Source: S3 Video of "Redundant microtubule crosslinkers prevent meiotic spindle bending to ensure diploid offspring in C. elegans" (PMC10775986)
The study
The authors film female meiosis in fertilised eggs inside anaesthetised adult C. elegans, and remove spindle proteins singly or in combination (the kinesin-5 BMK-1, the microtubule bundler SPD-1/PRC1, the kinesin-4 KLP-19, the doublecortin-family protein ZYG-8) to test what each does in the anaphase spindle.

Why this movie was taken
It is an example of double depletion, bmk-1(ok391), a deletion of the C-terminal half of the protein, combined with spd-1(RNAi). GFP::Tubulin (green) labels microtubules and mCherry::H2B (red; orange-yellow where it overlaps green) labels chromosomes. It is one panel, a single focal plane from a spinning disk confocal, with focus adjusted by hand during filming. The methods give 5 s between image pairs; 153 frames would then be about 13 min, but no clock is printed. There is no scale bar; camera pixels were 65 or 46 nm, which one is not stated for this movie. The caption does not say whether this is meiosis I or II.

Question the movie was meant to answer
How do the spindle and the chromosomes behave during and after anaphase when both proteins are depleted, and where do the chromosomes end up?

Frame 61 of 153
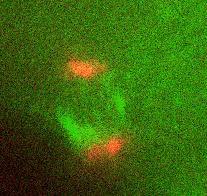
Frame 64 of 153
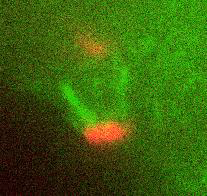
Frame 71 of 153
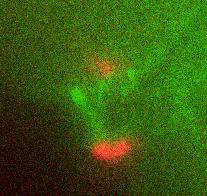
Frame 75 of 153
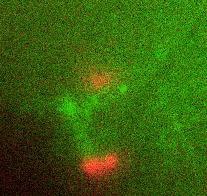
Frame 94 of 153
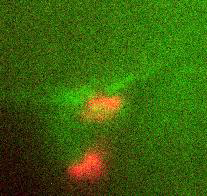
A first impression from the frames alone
Splayed midzone arms seem to open like an inverting umbrella, from a V along the spindle axis to a line across it. Seen: at frames 64-66 two straight arms form a V rooted at the cortical set. At 70-75 a central bundle joins the arm nearer the egg edge, forming a Y. By 79-83 the bright segments lie almost crosswise beside the inner set, and at 92-109 they form a nearly collinear chain on its deep side, roughly perpendicular to the line joining the sets. The notes report the V, the Y and the crosswise line separately and suggest buckling. Inference: the same surviving bundles may swing outward after losing their cortical ends, because nothing holds them to each other without SPD-1 and BMK-1. This differs from one rod bending. Refocusing could instead have replaced one set of bundles with another.

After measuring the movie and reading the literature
Broken spindle: V widens, but no swing crosswise
In one worm egg lacking two spindle proteins, two splayed spindle arms widened modestly into a V and then stopped widening; their shafts faded while their tips stayed bright, and no arm was seen swinging round into the crosswise line of tubulin that followed.

The decisive tests, a membrane marker, z-stacks and marking of single bundles, cannot be run on this one-plane movie. Everything below comes from one egg.

When two crosslinkers are missing, the worm egg's meiotic spindle breaks and its midzone splays. The first reader saw a V at frames 64-66, a Y at 70-75 and a crosswise line at 79-109, and proposed that surviving bundles swing outward like an inverting umbrella. The stages are real.

A limited opening is real too. Measured row by row, the angle between the arms grows from 17-19 deg at frames 59-60 to 33 at 64 and 39 at 66. My earlier measurement, that the left arm closes, was biased by tubulin at the arm's root and is withdrawn. But opening stops: 32 deg at 68, about 30 at 71 from few points. Tip span peaks at 60-67 px at 65-69 and falls to 51 by 76. The left arm stays about 25-30 deg from the chromosome axis at 64-71, then becomes noisy; the right arm can hardly be followed after 68. Nothing observed bridges some 35 deg and a straight line.

What changes is visibility. Left-shaft contrast falls from 59 at 68 to 13 at 77 while the tip stays bright. Two drops coincide with refocusing, so fading and defocus cannot be separated, and a swing out of the plane is not excluded. After refocusing at 148-149, straight arms rooted at the cortical set are visible again, old or new.

The line seems to be partly another structure. Its flanks exceed the null at 64-68 on both sides, although the test gives mixed results elsewhere, failing on the left even at 79-84. It meets the dark egg edge on the left; the right boundary is noisy. The inner chromosome set crosses it while the sets approach from 83 to 59 px. This fits the caption, both sets extruded, and Fig 2G, where the cortex is drawn deep to the inner set. Sub-cortical tubulin at this stage is published (PMC10569601). Against a purely cortical line, its centre is far brighter than its flanks, so it probably holds spindle remnants.

The sequence is seen in 0 of 4 other movies, only one of this genotype, which bends as a U. Broken spindles and double extrusion are the paper's own findings. What is left is a detail of how one such spindle ends: modest widening, tips outlasting shafts, and a crosswise tubulin line of untested origin.

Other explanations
1) Real swing of intact bundles into the line, partly out of plane: about 12%. For: inter-arm angle opens 17 to 39 deg at 59-66; tips continue into the line; an out-of-plane swing would also dim the shafts. Against: angle does not keep growing after 66, span narrows after 69, left arm stays near 25-30 deg through 71.
2) Focus swap, crosswise bundles wholly at another depth: about 18%. For: refocusing at 68-69 and 76-77; arms reappear at 148-149. Against: the left tip is followed at 69-85 through refocusing, though by brightest point only.
3) New crosswise microtubules after extrusion: about 10%. For: tubulin gathers beside the inner set later. Against: the line is complete by 79-83; stronger for late frames than early ones.

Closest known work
Nearest: PMC10775986 (opened; source): broken, splayed spindles and extrusion of both sets in this genotype. Left as new: only the time course in this egg (V widening that stops, tips outlasting shafts, crosswise line).
PMC10569601 (opened, passages): tubulin modestly enriched under the oocyte surface during polar body extrusion; no broken spindles.
PMC4557309 (opened, passages): mitotic central spindles rupture when the SPD-1/CYK-4 link is lost, with CYK-4 (not tubulin) lingering near broken tips; no crosswise line.
PMC7571700 (opened, passages): CLS-2 and polar body extrusion; no splayed bundles in passages read.
PMC10634869 (abstract opening only): KLP-19 and midzone overlap in mitosis.

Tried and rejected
Own errors corrected: left-arm closing from PCA is withdrawn, being biased by root tubulin; hand-placed left tips at 62-68 were replaced by measured ones. Tip spans after 77 rejected because the right-tip search switches segment. Novelty changed from artefact: focus alone is not shown to cause the change. Duplicates and green saturation: none. Stage/egg drift removed with cortical-set coordinates. Flank null test: passes left and right at 64-68, mixed elsewhere. Brightness step as egg boundary: clear only at left. S2 line ridge search caught chromosome-associated tubulin, so not counted. Five literature searches found no paper on crosswise reorientation of midzone bundles.

